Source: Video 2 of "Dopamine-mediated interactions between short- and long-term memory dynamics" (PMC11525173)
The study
The authors image spiking of dopamine neurons and mushroom body output neurons (MBONs) in awake, head-fixed adult female flies, through a window cut in the cuticle by laser, to study how odour valence and learning are encoded.

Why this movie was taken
It is part of the basic description of MBON spikes. One MBON-γ1pedc>α/β neuron expresses pAce, a voltage indicator that brightens on depolarisation. Epifluorescence was recorded at 1,000 frames per s. The movie is not one spike but an average over 846 detected spikes, spline-interpolated to 50 µs steps, so finer timing is interpolated. Grey shows the fluorescence image of the cell; the colour scale (black-red-yellow) shows ΔF/F from 1 to 3%. Single panel; labels mark the soma, a red box dendrites, a blue box axon. The red clock runs from −3 to about +3 ms; zero is the spike peak in the dendritic tree. Playback is 10 frames per s. Scale bar 10 µm. The exact driver line is not stated for this movie.

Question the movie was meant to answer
Where and when does the membrane voltage change across the parts of this neuron around the time of a spike?

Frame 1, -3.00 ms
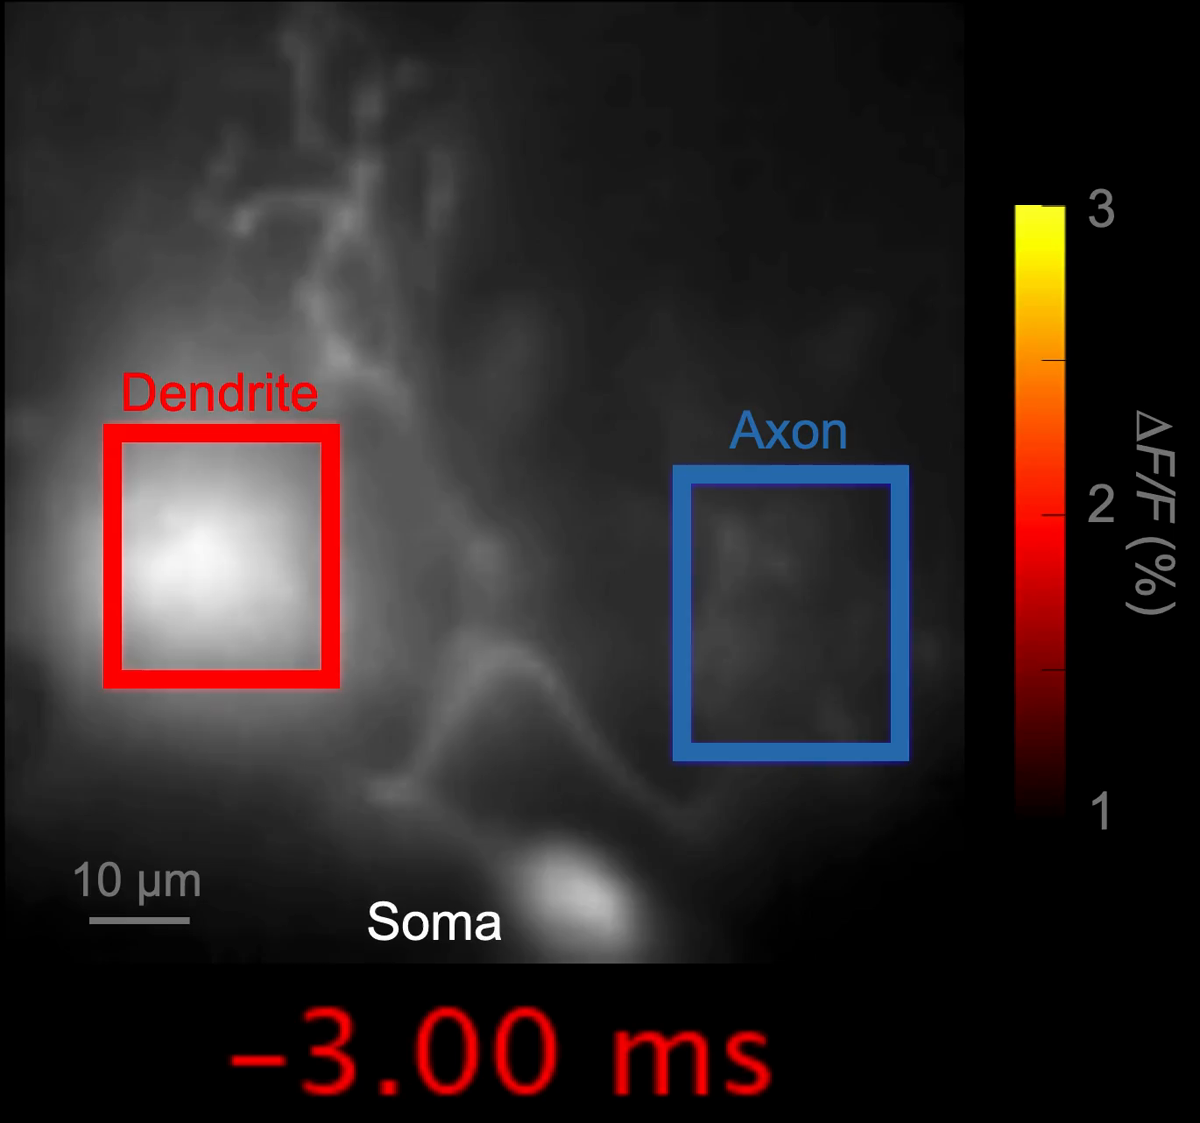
This cell is a mushroom body output neuron, MBON-γ1pedc>α/β, with the unipolar layout typical of insect neurons: the soma sits off to the side and a thin neurite links it to the arbors where signals are handled. From other work, its dendrites in the γ1 and peduncle compartment collect cholinergic input from odour-coding Kenyon cells. Dopamine from PPL1-γ1pedc can depress those synapses during aversive learning (PMC4893166). Its GABAergic axon projects to the α/β lobes on both sides of the brain (PMC4273437) and inhibits targets that include other output neurons, so its spike rate helps set whether the fly approaches or avoids an odour.

The dense dendritic tuft and the soma stand out because they hold much pAce-bearing membrane in the light path, whereas the thin arched neurite and sparse axonal branches are faint; this resting brightness does not report voltage. The test is which part depolarises first and how far the spike spreads, including whether it invades the soma. In other insect neurons, spikes often start in the neurite or axon away from the soma, which then sees only a weakened version.

Three milliseconds before the dendritic peak, the neuron is between spikes: no part exceeds the 1% ΔF/F display threshold in this average, although smaller depolarisations would stay hidden.

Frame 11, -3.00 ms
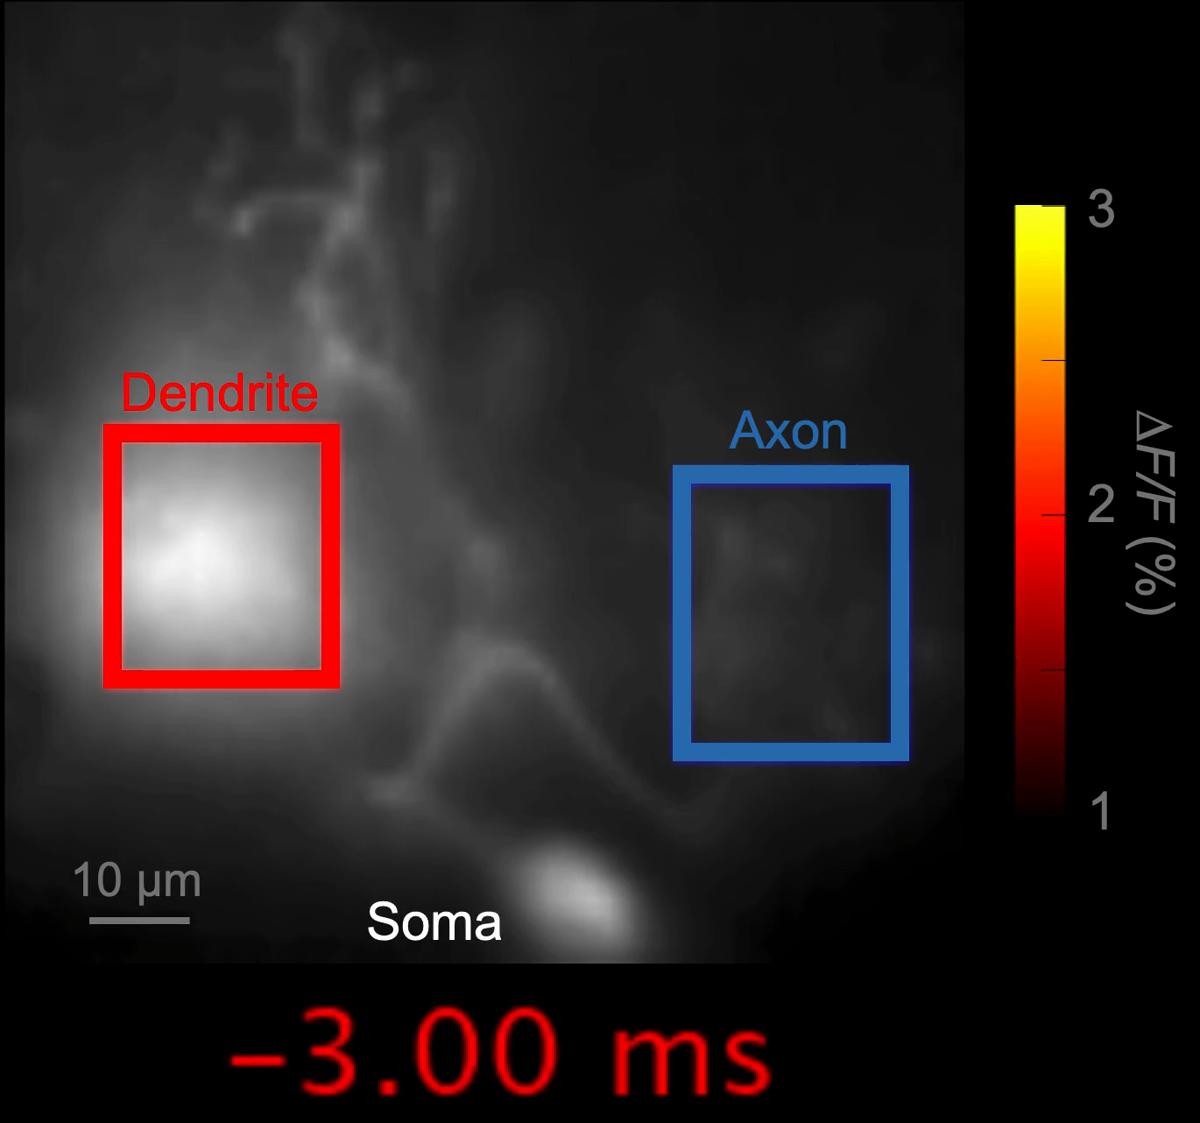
The neuron is still between spikes: the clock stays at −3.00 ms, so no biological time has passed, and dendrites, neurite, axon and soma all remain below the 1% ΔF/F threshold. The slight dimming of the whole cell and its background is a display change, not hyperpolarisation, because it occurs while the clock is stopped.

This quiet state is the baseline for judging the spike. Because 846 spikes are averaged, Kenyon cell inputs arriving at random times relative to the spike would largely cancel, leaving only voltage changes locked to it. Any depolarisation that reliably precedes the spike is therefore either still too small to display at this point or begins later; the frames cannot tell which.

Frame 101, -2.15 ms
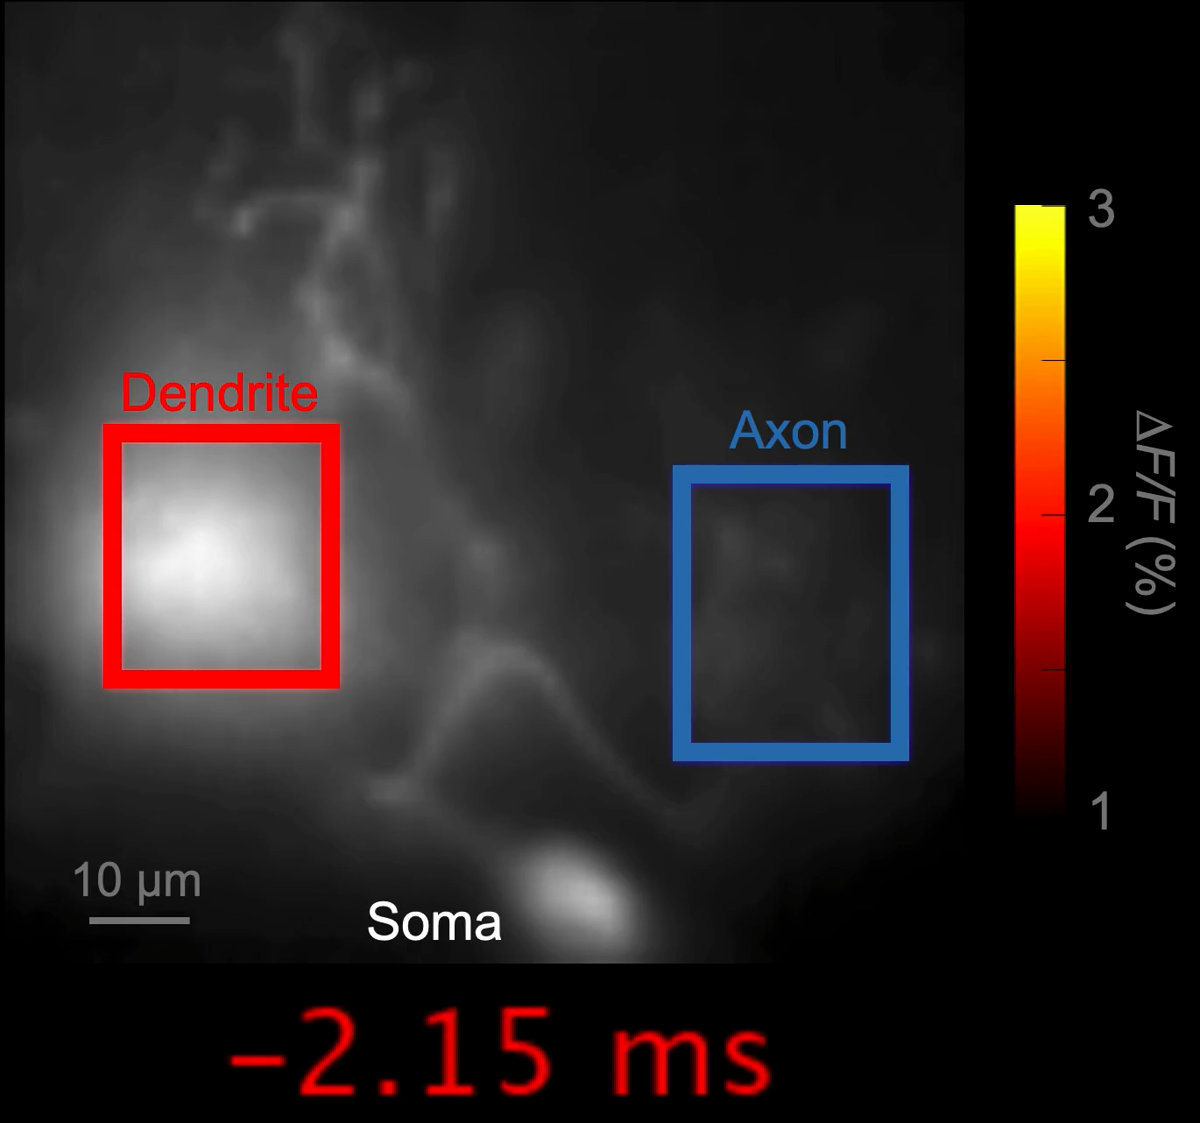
The neuron is still below display threshold as the clock runs from −3.00 to −2.15 ms: dendrites, neurite, axon and soma all stay under 1% ΔF/F in the spike-triggered average. Any depolarisation large enough to display must therefore develop within roughly the last 2 ms before the dendritic peak. A large, slow ramp shared by the whole cell and locked to the spike is unlikely over this interval, though a smaller one could be hidden.

Underneath, the membrane is probably drifting toward threshold as excitatory input and intrinsic currents add up, before enough voltage-gated sodium channels open for the regenerative upstroke. That is inference, since none of it is visible here. This 0.85 ms is also shorter than one camera sample, so the interpolated frames could not reveal a finer sequence between compartments. Where the spike starts remains open.

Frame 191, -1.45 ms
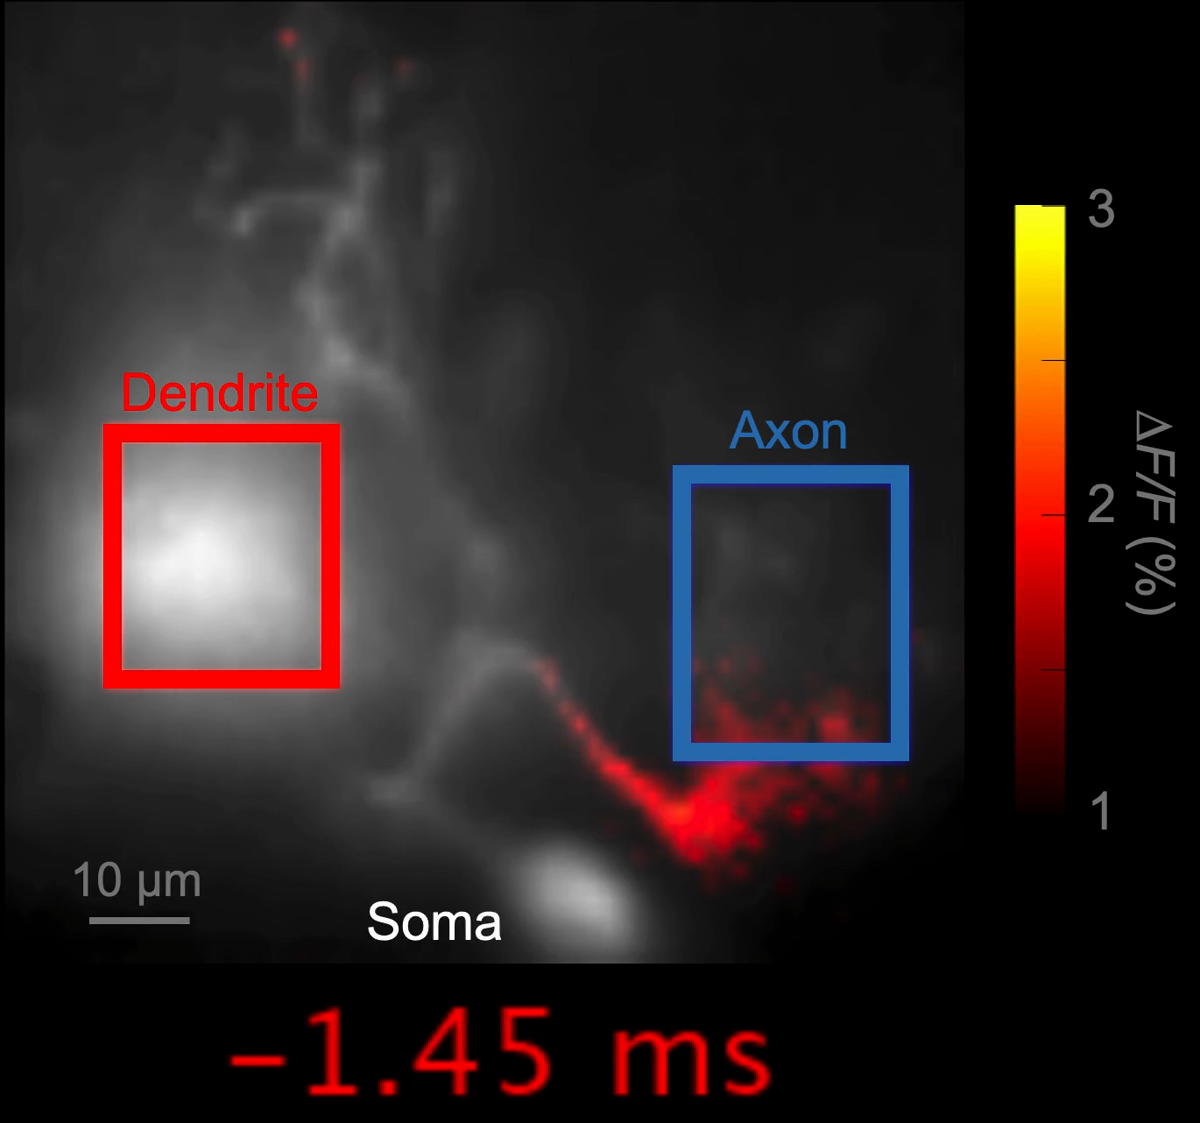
The spike first becomes visible where the neurite enters the axonal arbor, well away from the dendrites and roughly 70 µm from the soma along the neurite, although soma and axon lie close together in the image. Depolarisation crosses 1% ΔF/F there just after −1.8 ms, then appears in two directions: into the nearby axonal branches and back along the neurite almost to the top of its arch. By −1.45 ms the junction has risen to about 2%, while dendrites and soma remain below threshold.

This favours spike initiation in or near the proximal axon, probably because voltage-gated sodium channels are concentrated there. Synaptic current from the dendrites could bring that membrane to threshold without itself reaching 1%. Current spreading back along the neurite could then carry the spike toward the dendrites.

A larger or less background-diluted signal would also cross a fixed threshold sooner, and the steps are interpolated, so apparent spread is not conduction speed. A few distant fine branches also cross 1%; whether these are axonal or noise is unclear.

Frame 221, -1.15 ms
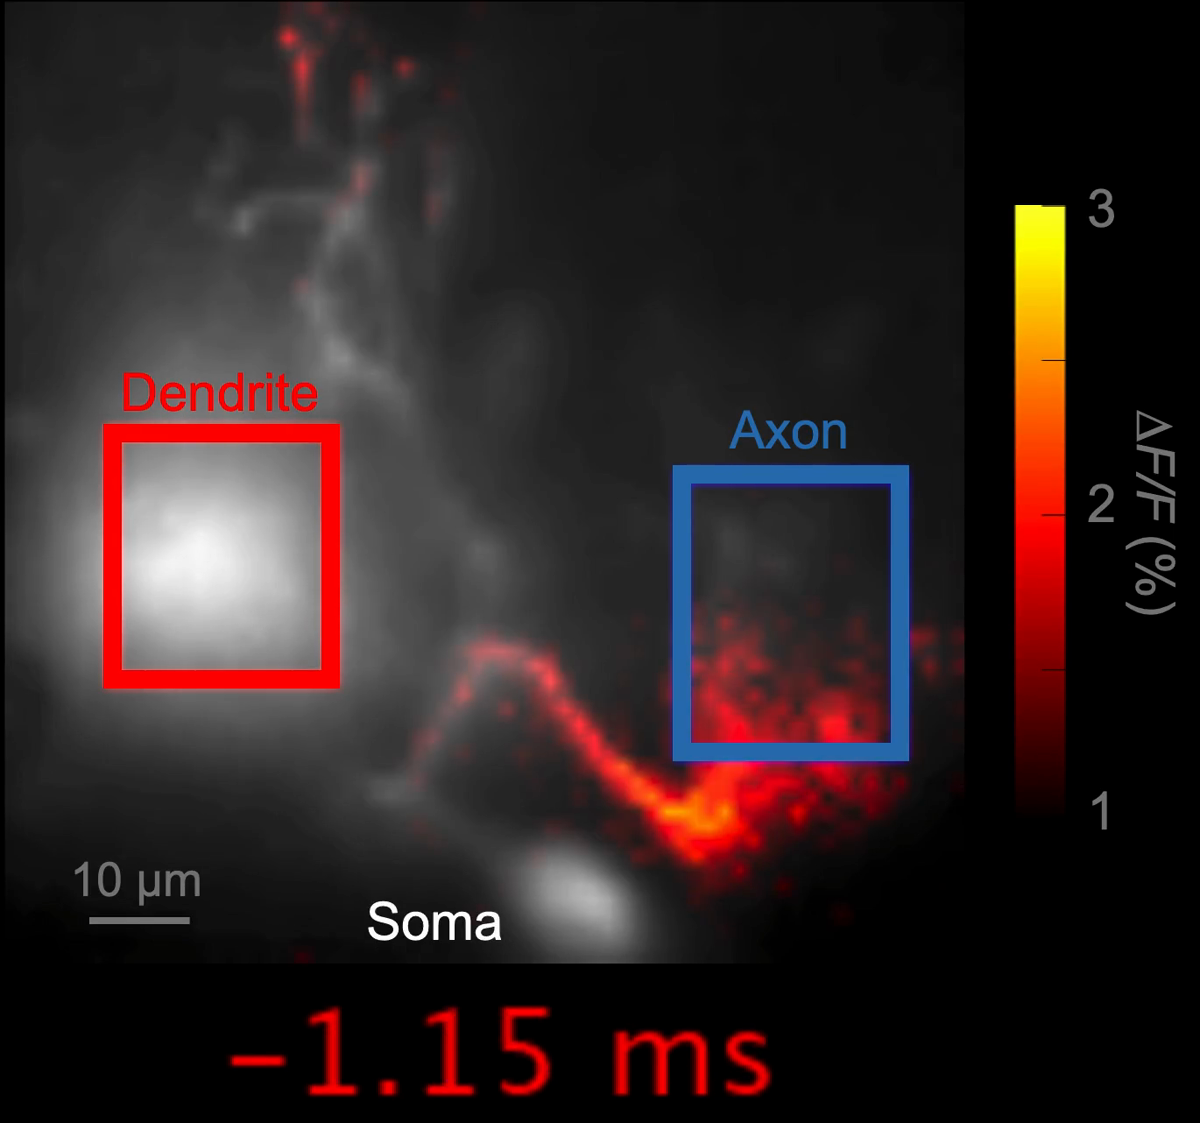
The spike is still growing at the proximal axon while depolarisation extends back along the neurite toward the dendrites. The junction with the axonal arbor climbs from about 2% to roughly 2.5% ΔF/F, probably as sodium channels continue to open. The signal crosses the top of the arch and weakly reaches most of the far limb, fading with distance from the junction. That gradient fits current spreading backward from an axonal initiation site, though the frames cannot separate passive spread from active conduction. More axonal branches also cross 1%, so the output side is depolarising before the dendrites and soma, which remain below threshold.

The distant fine branches now brighten along recognisable processes, making noise a less likely explanation than it seemed earlier. They exceed 1% before most of the trunk below them, but this need not mean a second initiation site: dendritic glow may dilute the trunk's ΔF/F, or the camera may sample different rows of the frame at slightly different moments. This 0.30 ms interval also lies within one camera sample.

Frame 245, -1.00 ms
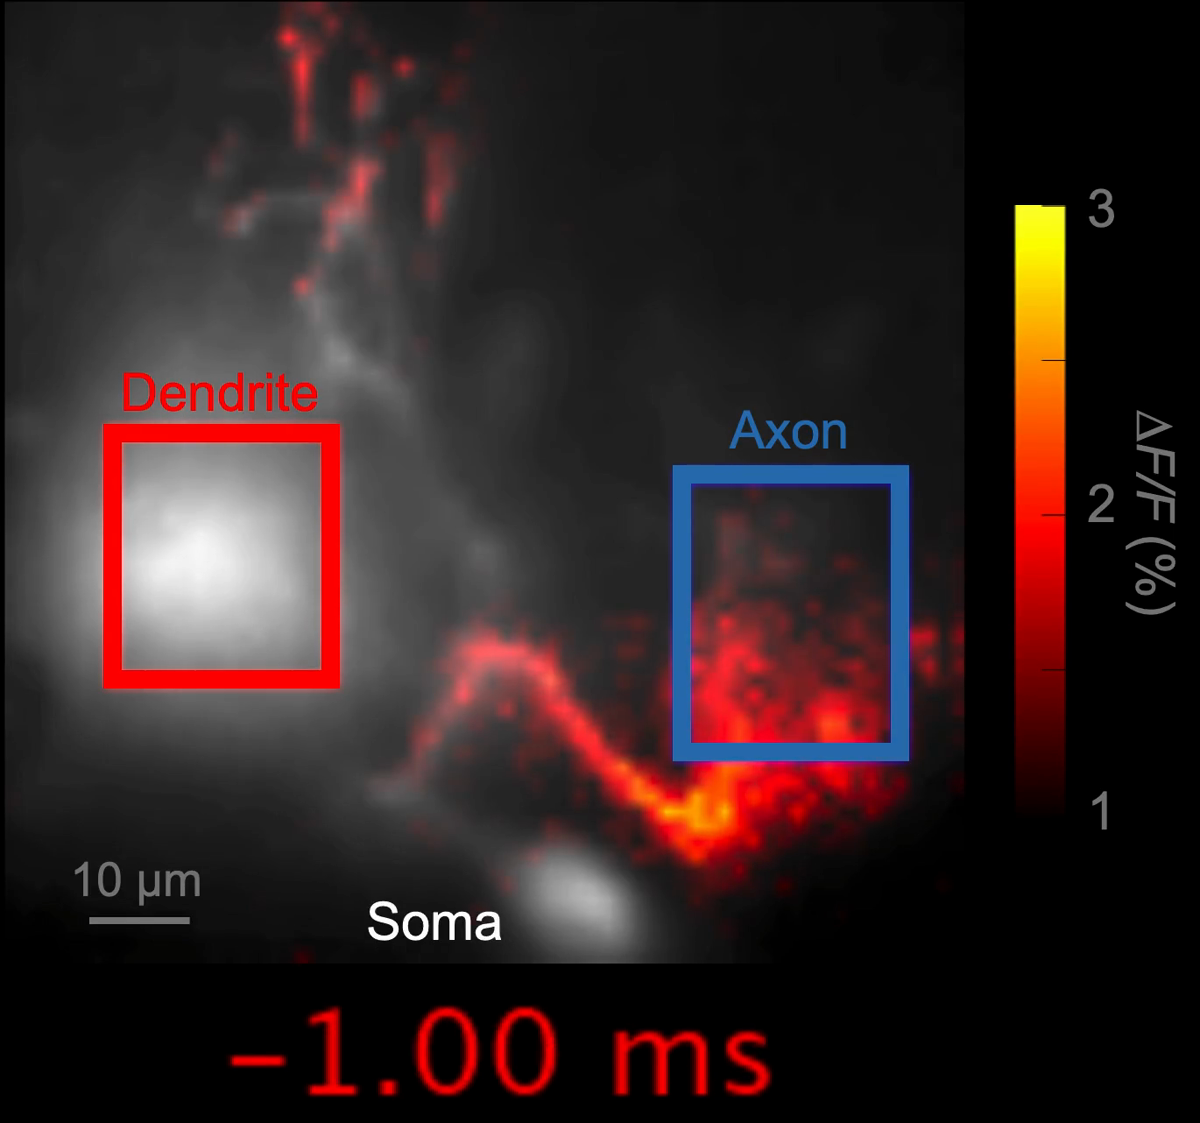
The spike is now growing mainly away from its apparent starting point. The proximal axon edges up only slightly from about 2.5% ΔF/F, while depolarisation strengthens along the neurite's far limb and takes in more of the axonal arbor, reaching branches farther from the junction. The axonal membrane near the junction may be nearing its peak, as sodium channels begin to inactivate and potassium channels open, while current flowing outward charges its neighbours. If this depolarisation reaches the output synapses, it should open calcium channels and promote GABA release, which pAce does not report.

The distant fine branches also strengthen, and the signal now reaches the point where several of them join, supporting a real voltage change there. The trunk below stays mostly under 1%, so the route by which they depolarise remains unresolved. Dendrites and soma are still below threshold, with only isolated specks at the soma's edge.

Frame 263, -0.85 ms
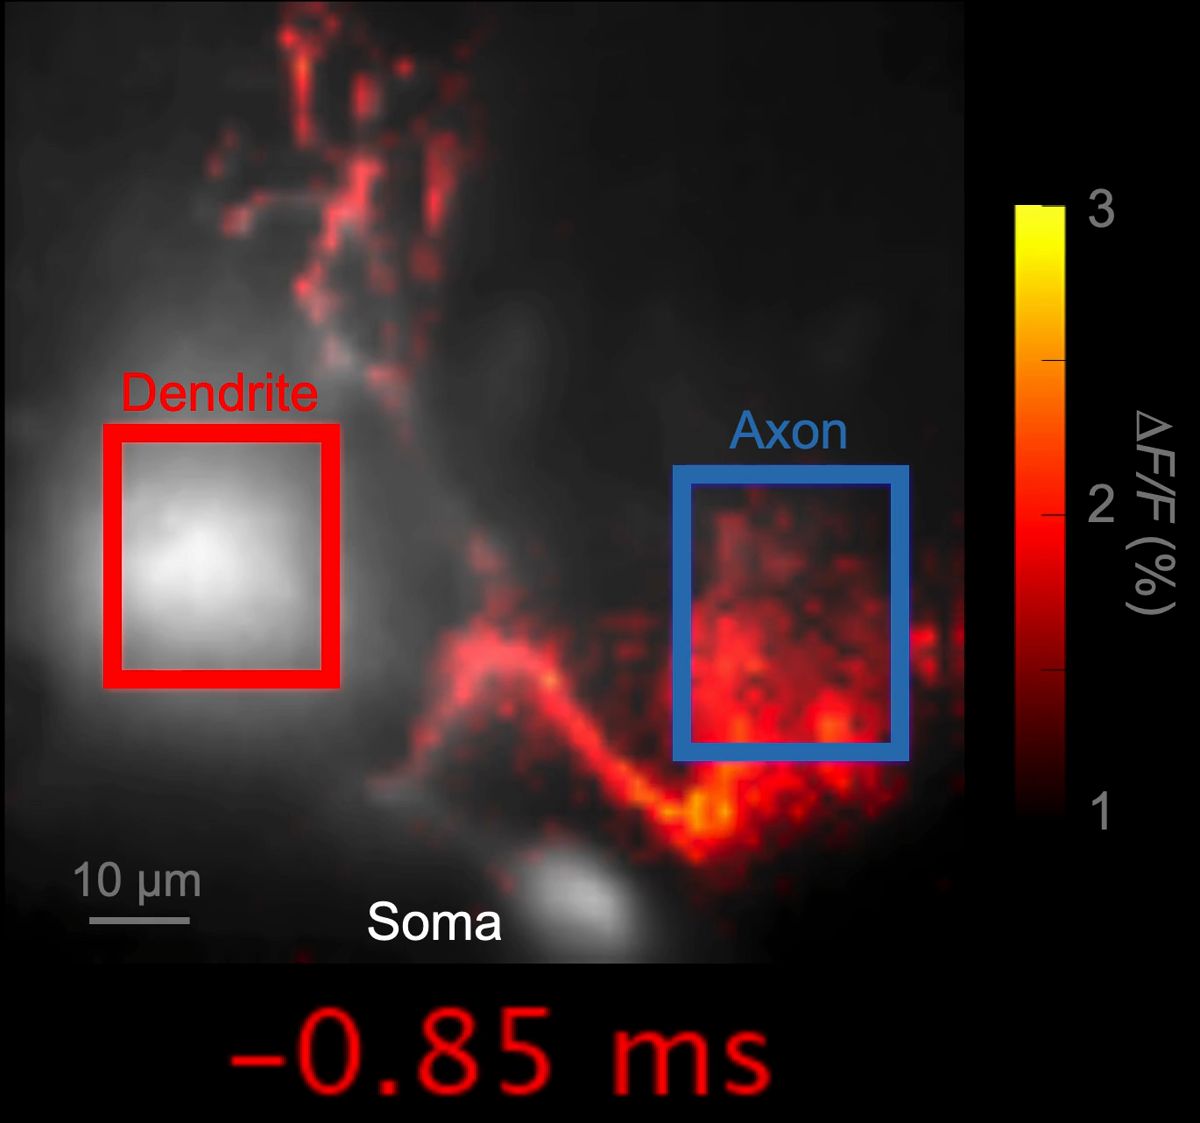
The spike has levelled off where it began and now gains mostly in membrane farther away. The proximal axon holds near 2.5% ΔF/F while the axonal arbor fills upward from its base and the top of the neurite's arch strengthens, consistent with sodium and potassium currents nearly balancing at the junction while current still charges membrane downstream.

The distant branches now form a more continuous tree above 1%, strongest toward their outer parts and fading where they join the upper trunk. Depolarisation also appears at the trunk's lower end, just above the arch, and only the middle stays below threshold. A spike climbing the trunk should reach the outer tips last, so their lead is not what simple conduction along it predicts. Dilution by dendritic glow, a separate source of current, or camera rows sampled at different moments could produce it. The last is plausible because arbor and branches both fill in level bands toward the frame's midline rather than along single processes. The branches may be axon bound for the α lobe, a known target (PMC4273437), but they are unlabelled here.

The dendrites and soma stay below 1%, apart from faint specks where the neurite meets the soma; their large membrane area may slow and shrink the voltage change, and out-of-focus fluorescence may hide a small one.

